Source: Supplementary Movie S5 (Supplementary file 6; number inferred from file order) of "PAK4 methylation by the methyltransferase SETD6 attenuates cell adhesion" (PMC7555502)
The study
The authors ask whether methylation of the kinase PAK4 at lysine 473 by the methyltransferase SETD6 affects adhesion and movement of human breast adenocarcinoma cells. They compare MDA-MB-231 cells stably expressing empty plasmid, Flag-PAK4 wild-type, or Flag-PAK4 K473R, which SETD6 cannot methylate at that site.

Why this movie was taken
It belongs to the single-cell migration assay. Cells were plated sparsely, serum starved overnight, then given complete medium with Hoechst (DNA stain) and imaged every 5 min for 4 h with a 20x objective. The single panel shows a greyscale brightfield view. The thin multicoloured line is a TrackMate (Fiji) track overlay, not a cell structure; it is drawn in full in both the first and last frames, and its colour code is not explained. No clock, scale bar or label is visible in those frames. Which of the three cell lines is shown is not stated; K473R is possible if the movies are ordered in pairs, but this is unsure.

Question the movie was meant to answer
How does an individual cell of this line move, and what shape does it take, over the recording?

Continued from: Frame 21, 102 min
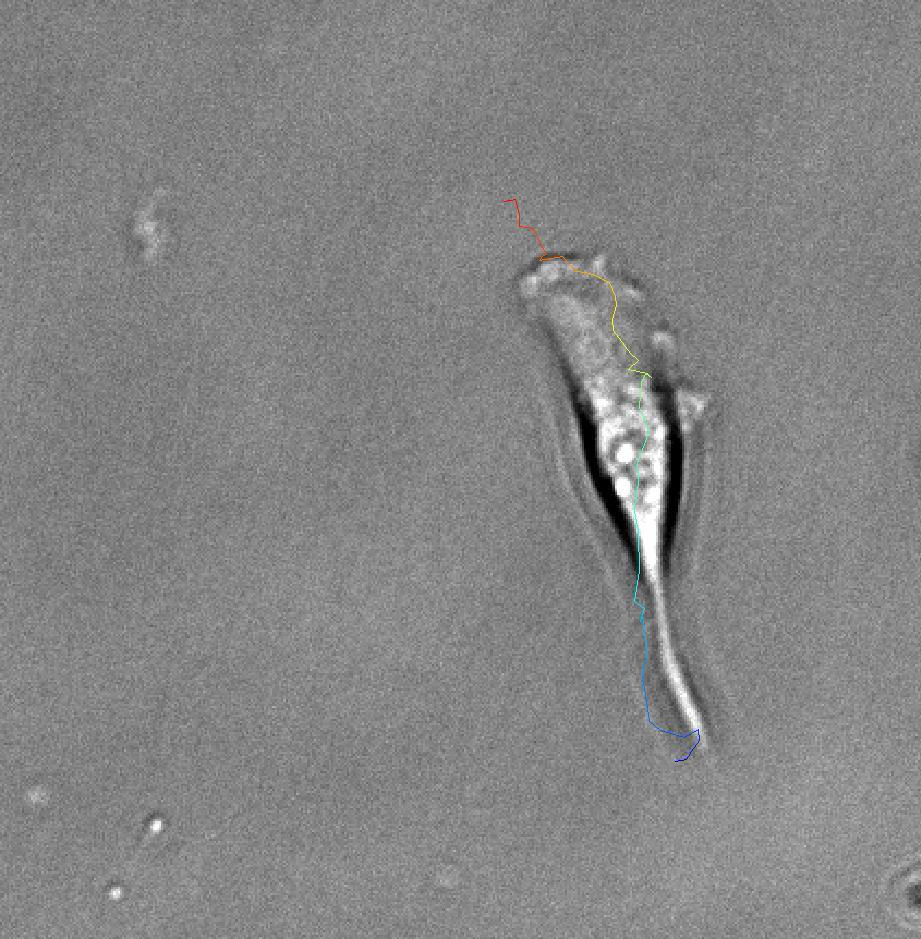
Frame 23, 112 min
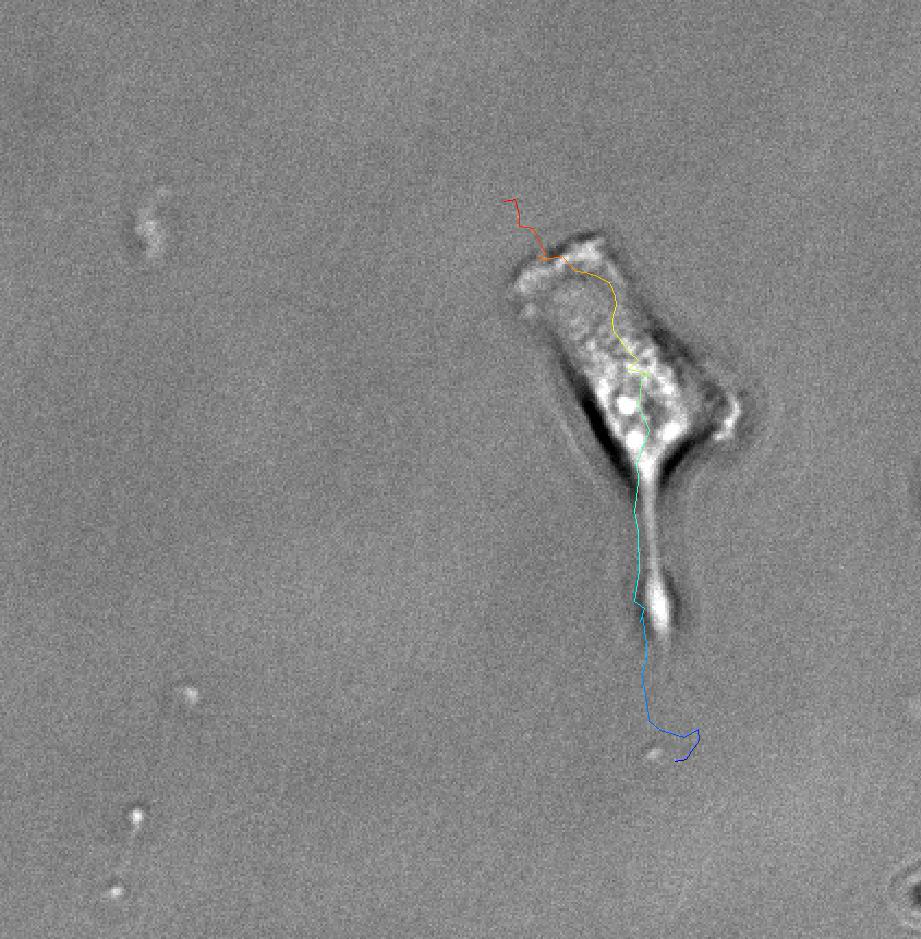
The cell shifts its tail from slow slipping to abrupt retraction, so the gentle peeling I described at 102 min was only a prelude. The tail shortens sharply by 107 min, and cytoplasm gathers in a teardrop at its tip, probably as weakened adhesions give way under actomyosin tension. The tip then creeps only slightly by 112 min while the stalk thins again, suggesting that remaining or newly engaged adhesions catch it. The bright vesicles advance most during the retraction and more slowly afterward, as expected if lost rear resistance frees the body.

The flank protrusion grows into a broad ruffle by 107 min. Its outer edge then holds while the ruffle shrinks to a thin rim, and granular cytoplasm spreads toward its base, widening the rear of the body. This site has probably gained adhesion, becoming a side anchor rather than a new leader. The main front gains little, gathering its ruffles into a crescent that then splits, so the body is still catching up.

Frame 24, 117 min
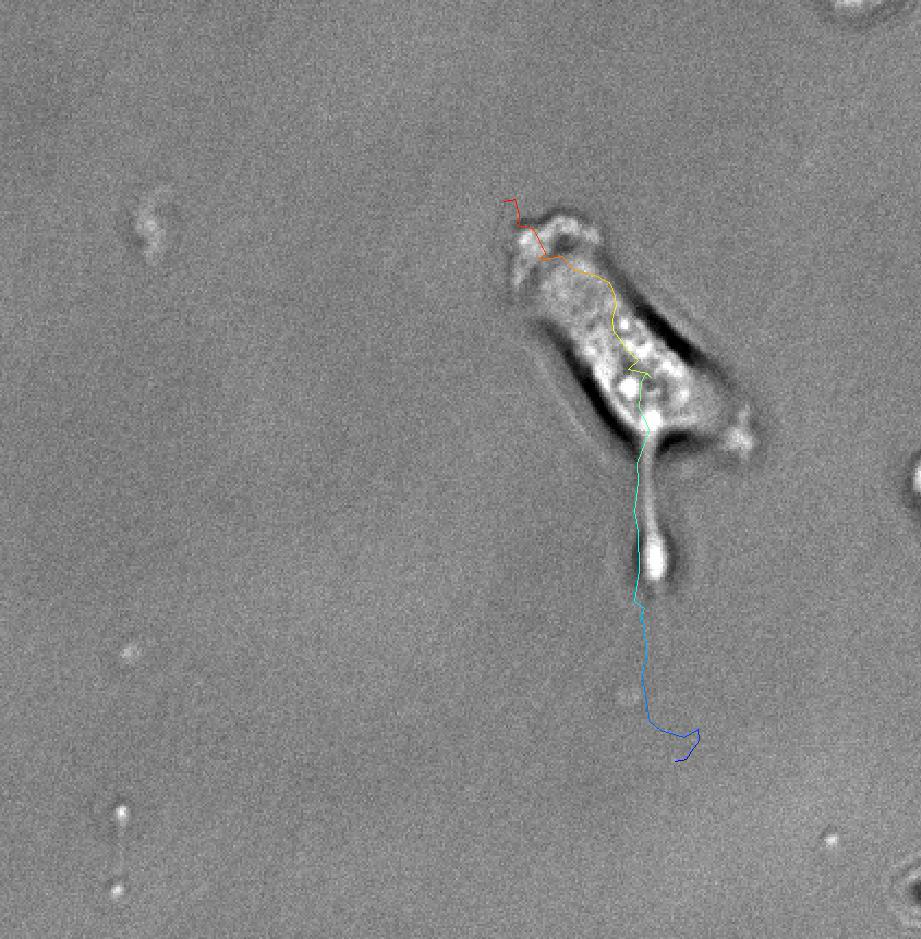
The cell frees its tail for a second time, so the catch I inferred at 112 min was brief. The teardrop tip slides forward about as far as the tail's base, and the stalk keeps most of its length. The tail is therefore being towed largely as a unit rather than stretched against a fixed tip, suggesting that its remaining adhesions now slip under actomyosin tension. The bright vesicles advance by less than half that distance, with negligible field drift, so the rear is closing up on the body.

The flank ruffle collapses into a compact knob that stays out at the edge, supporting its role as an anchor. The body edge between it and the leader straightens with a thick, dark margin, and the rear edge toward the tail flattens. Load is probably passing from the tail to this corner, making it a second rear anchor. The leader meanwhile pushes out a looped ruffle, renewing its advance, probably through branched actin assembly.

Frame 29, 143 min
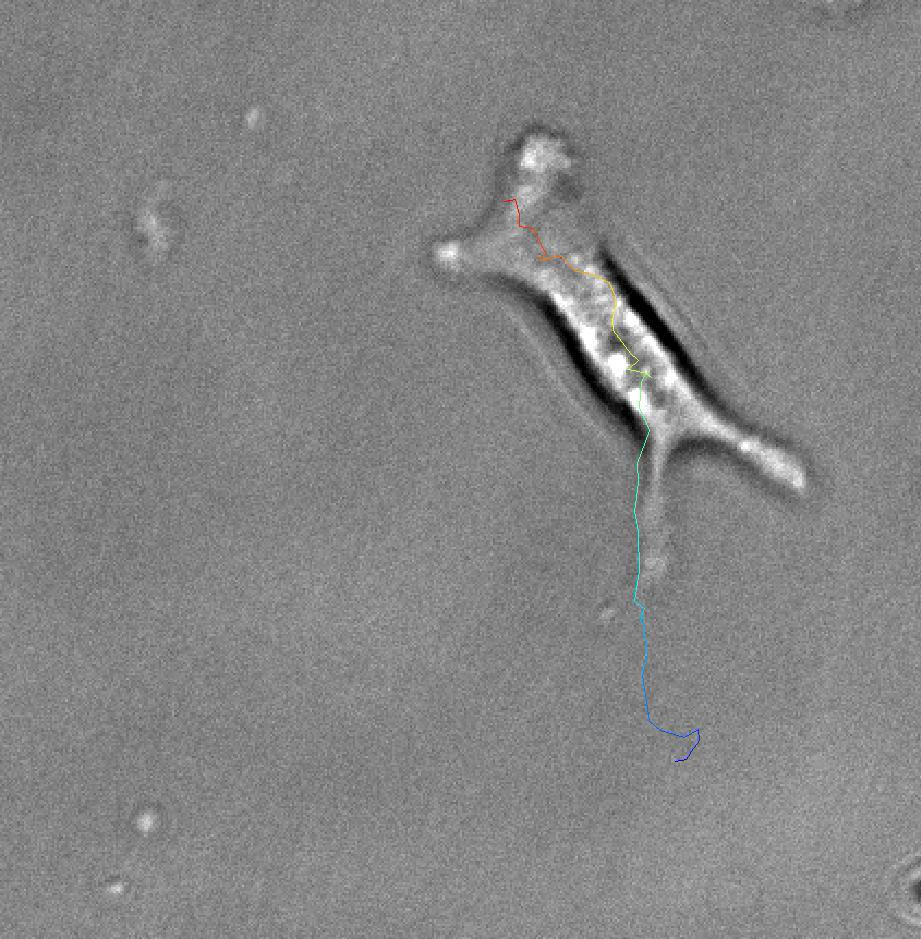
The cell loses its single-front shape and becomes stretched between four ends, so the body nearly stalls. The leader's ruffle splits by 123 min, and from 128 min its two corners grow apart as separate arms, leaving thin lamella with an inward-curving edge between them. Rac-driven actin assembly has probably broken into two competing sites.

At the rear, the flank knob moves outward almost steadily, ruffles at its tip, then smooths into a club on a narrowing stalk. It was therefore not just the anchor I proposed at 117 min, but a new protrusion pushing away from the front.

The tail's teardrop spreads into a rod, then drains to a faint stub by 133 min. By 143 min a longer, broader process lies along the same line, probably regrown or refilled along a retraction fibre or membrane remnant.

The bright vesicles edge forward only slightly, beyond negligible drift, while the body slims, consistent with opposing actomyosin tension limiting net translocation.

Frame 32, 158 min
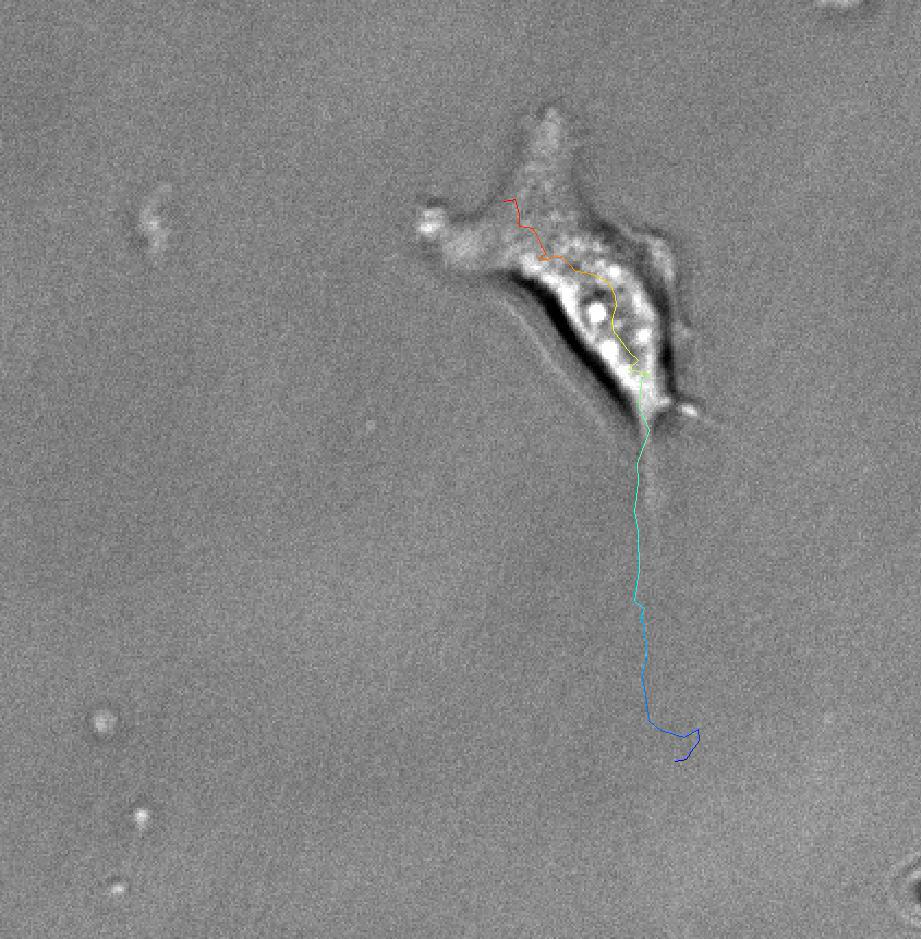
The cell comes out of its four-way stalemate as one rear end drains and then lets go. The flank club, a real protrusion until 143 min, becomes a tail: its tip nearly holds at 148 min, the stalk drains to a rod with slight slipping by 153 min, and by 158 min it has snapped back to a beaded stub with a faint thread, probably a retraction fibre. The regrown process on the old tail line also shortens and fades. Rear adhesions are probably failing under actomyosin tension.

The bright vesicles hardly move before 148 min, then advance well beyond the negligible drift in both later steps. The body therefore starts to gain ground while the stalk drains, before the final snap, and keeps going through it. It shortens into a wedge as granules spread into the front lamella.

Both front arms extend modestly, leaving their competition unsettled. A third site opens as a shoulder ruffle at 153 min and spreads along the flank by 158 min. Because it precedes the snap, rear release did not start it, though freed membrane or lower tension could help it spread.

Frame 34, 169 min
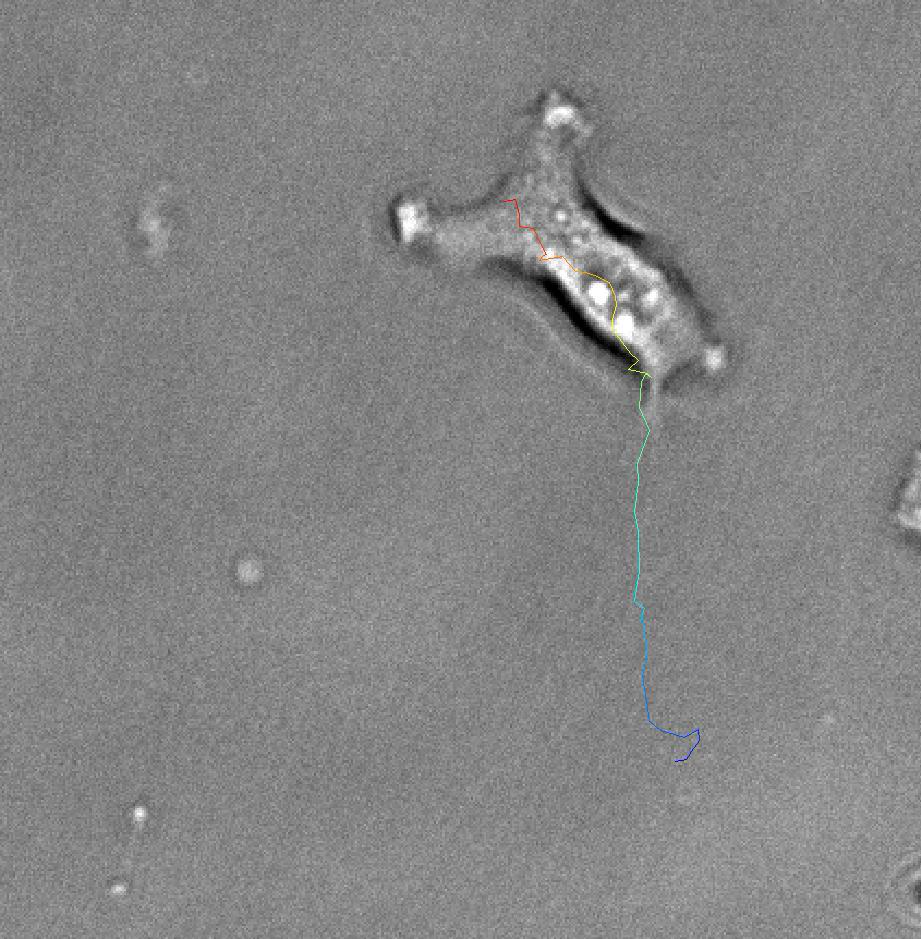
The cell turns its third protrusive site into another rear corner while two front arms keep competing. By 163 min the shoulder ruffle is gone and that edge has become smooth with a thick, dark margin, while a faint ruffle stands off the flank nearer the rear, probably joined to the body by lamella too thin to resolve. By 169 min paler cytoplasm fills this region out to a compact bright knob, squaring off the rear. Protrusive activity therefore shifts rearward along the flank, so the shoulder was not the lasting third front I suggested at 158 min. The inward-curving edge beside the knob suggests it may be anchored.

The snapped stub is absorbed by 163 min, and the old tail-line process thins and shortens, so rear release continues. Both arms renew tip ruffles, probably through branched actin; the side arm extends somewhat more. With negligible field drift, the bright vesicles edge forward modestly, as expected if diverging fronts and the new rear corner split the traction.

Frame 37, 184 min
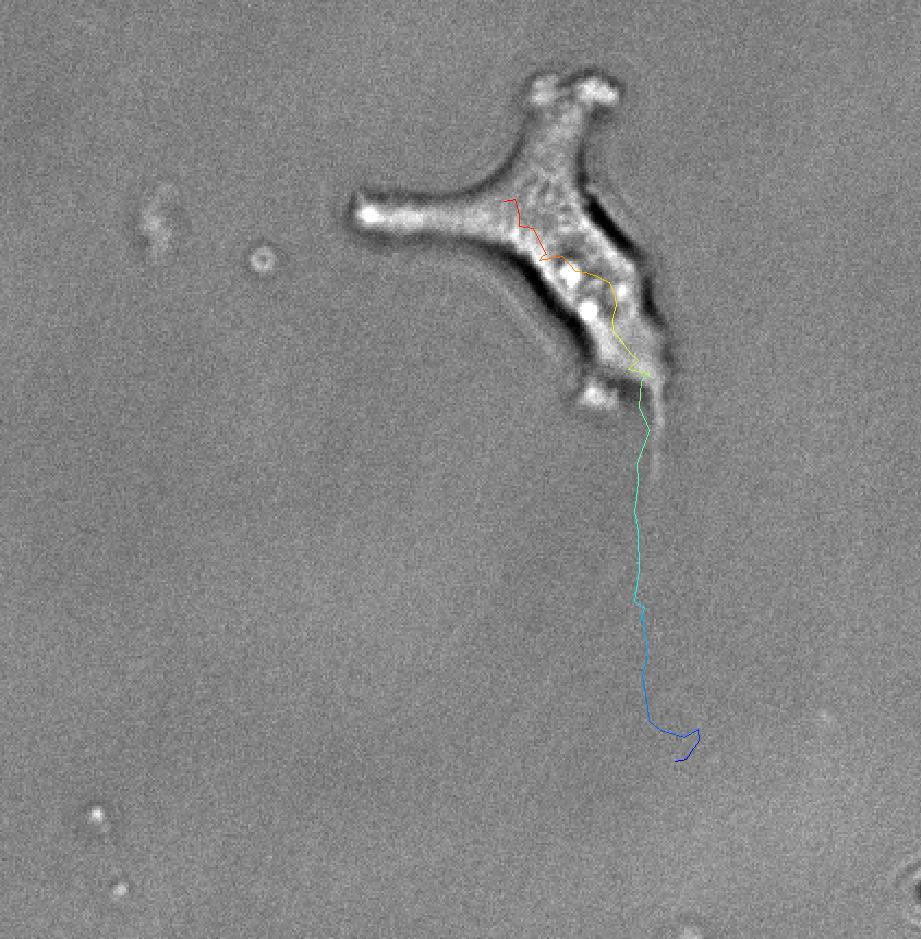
The cell begins to favour one front while its rear keeps changing. The arm in line with the body weakens to patchy ruffles at 174 min, then spreads into a broad two-lobed ruffle by 184 min, probably through renewed branched actin. The side arm still lengthens, but its tip ruffle shrinks to a compact point and its shaft slims to a rod. Earlier ends took this form before becoming tails, so it may be turning into an anchored arm, though it has not retracted.

The rear corner knob pushes backward as a ruffle by 174 min, holds, then is withdrawn by 184 min, so it was more protrusive than the anchor I suggested at 169 min. A ruffle then opens at the opposite rear corner, and a thin process lengthens along the old tail line from 179 min, probably following retraction fibres. The bright vesicles move forward, then sideways toward the side arm after 179 min, with negligible drift; loss of the rear corner probably shifted the balance of actomyosin tension.

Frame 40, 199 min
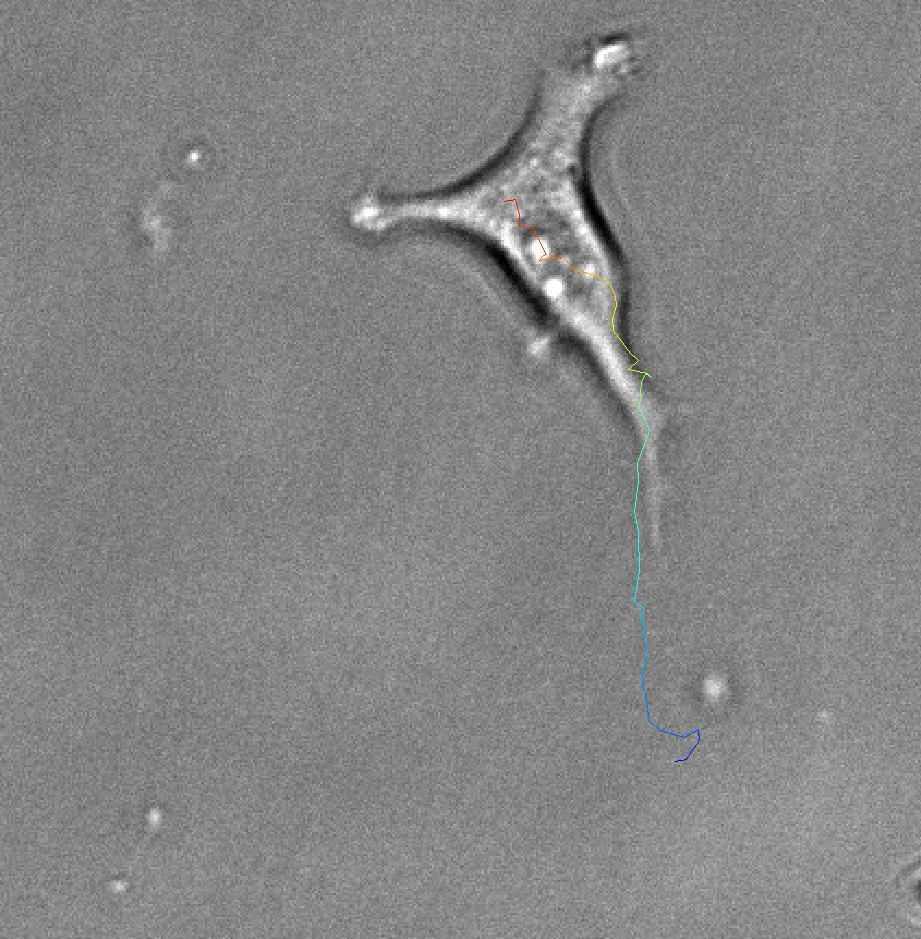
The cell remakes its tail along the old tail line and becomes three-pointed, with the leading front pulling ahead. The rear corner ruffle broadens at 189 min, collapses into a blunt prong by 194 min, and is reduced to a small knob on the flank by 199 min. The other corner spreads briefly into a thin fan at 194 min, while its process lengthens backward as the body moves forward. This is therefore new extension, probably along retraction fibres. By 199 min the rear body has drained into a tapering stalk leading into it.

The side arm thins to a rod but its tip holds, supporting the anchored-arm idea. However, a fresh tip ruffle by 199 min shows that it has not lost protrusive activity. The main front advances, gathering its ruffles onto one corner.

The bright vesicles move fastest after 189 min, heading between the two arms, with negligible drift. Both arms are probably pulling the body, so the side arm still steers it. The inward-curving margins between ends suggest shared actomyosin tension.

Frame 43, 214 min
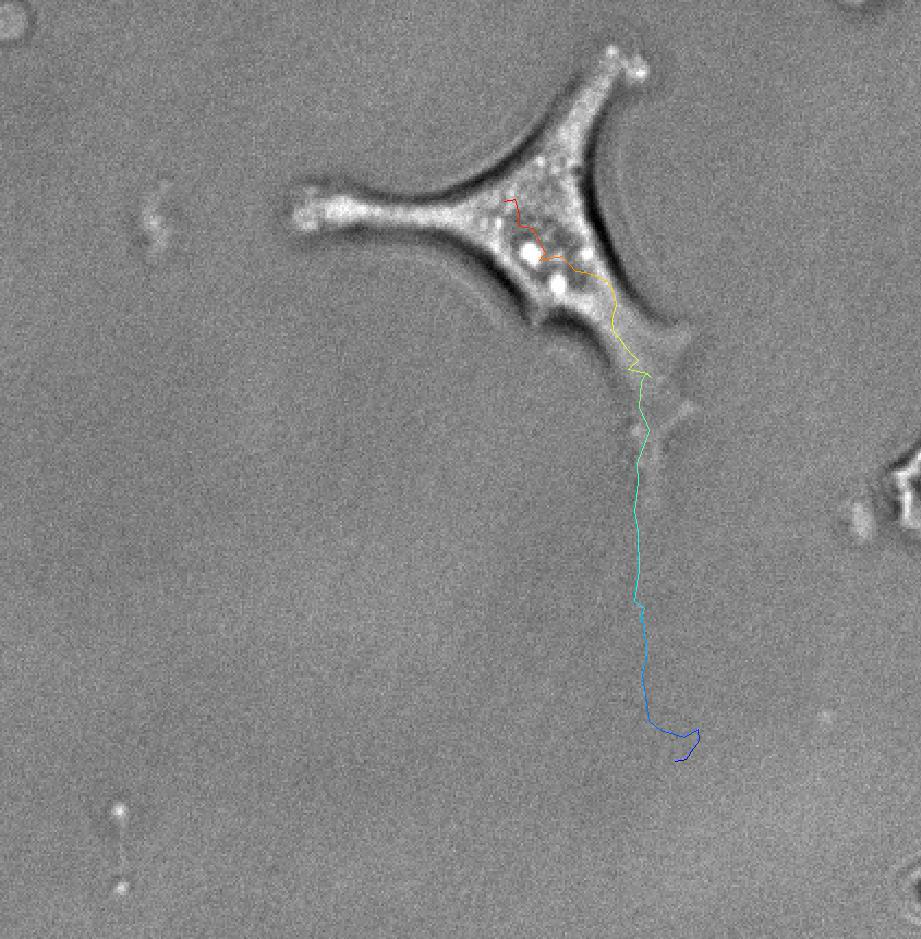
The cell swaps leaders: the side arm becomes the more active front, while the former main front weakens. The side arm's tip ruffle grows by 204 min and its tip advances in every step, a little faster after 204 min than before, as its shaft lengthens and thickens near the tip. This overturns my idea that it was becoming an anchored tail. The main front loses its ruffles by 204 min and narrows to a taper by 209 min, regaining only small tip ruffles by 214 min. The arms may compete for limited Rac activity or membrane.

The tail thins and shortens by 204 min, then collapses by 209 min, probably under actomyosin tension. The flank knob grows into a ruffled foot, then is withdrawn to a spike by 214 min, as thin lamella and faint strands spread around the old tail base, perhaps along retraction fibres.

The bright vesicles barely move, with negligible drift, so this tail release does not drive the body forward. Opposing pull from the two arms and the renewed rear protrusions probably holds it in place.

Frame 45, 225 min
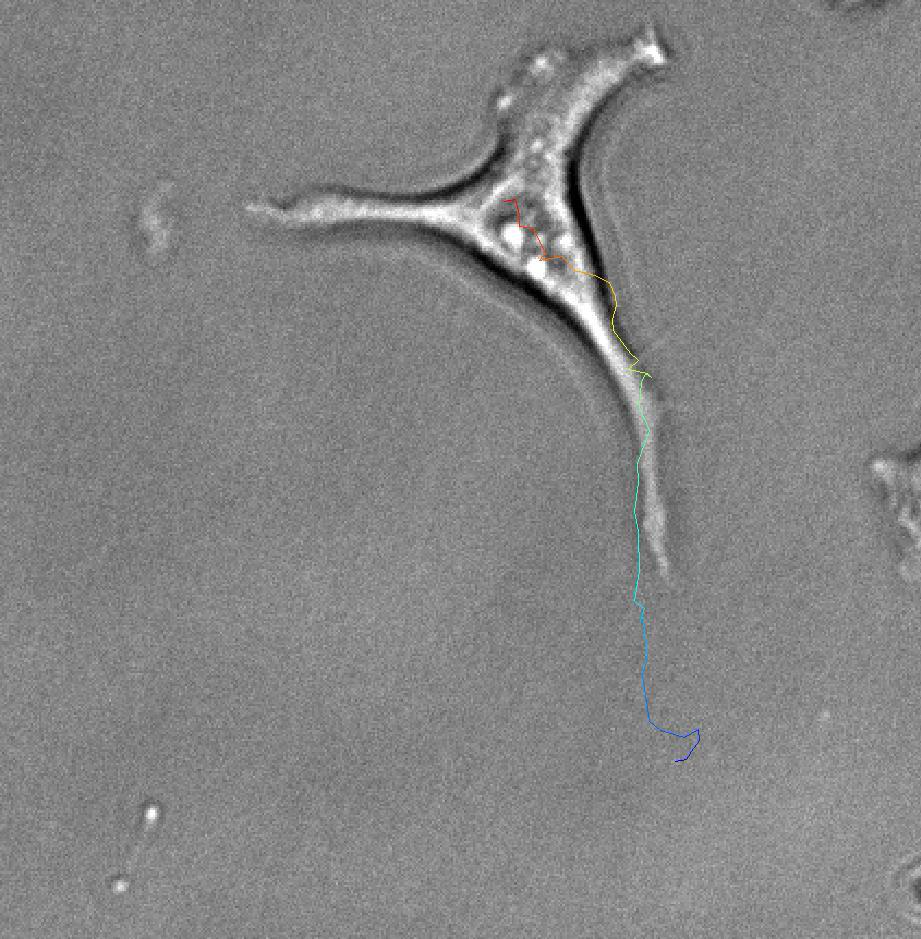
The cell swings its leadership back toward the main front, so the side-arm takeover I described at 214 min was short-lived. A new ruffle opens on the main arm's inner flank by 220 min. By 225 min it has moved outward and thin, granular lamella fills the space behind it, widening the arm, probably through Rac-driven branched actin. The arm's tip also advances with a compact ruffle. The side arm loses its broad ruffle by 220 min, then sends out a thin, tapered process, so it still extends but no longer builds a broad front.

At the rear, the flank spike is absorbed into a smooth margin by 220 min. Afterward the faint lamella and strands consolidate into a long, thick tail reaching well beyond their earlier end. This is quick regrowth or refilling, probably along retraction fibres on the old tail line, rather than stretching alone.

The bright vesicles move forward mainly after 220 min, with negligible drift, but only modestly, as expected if three pulling ends share actomyosin tension.

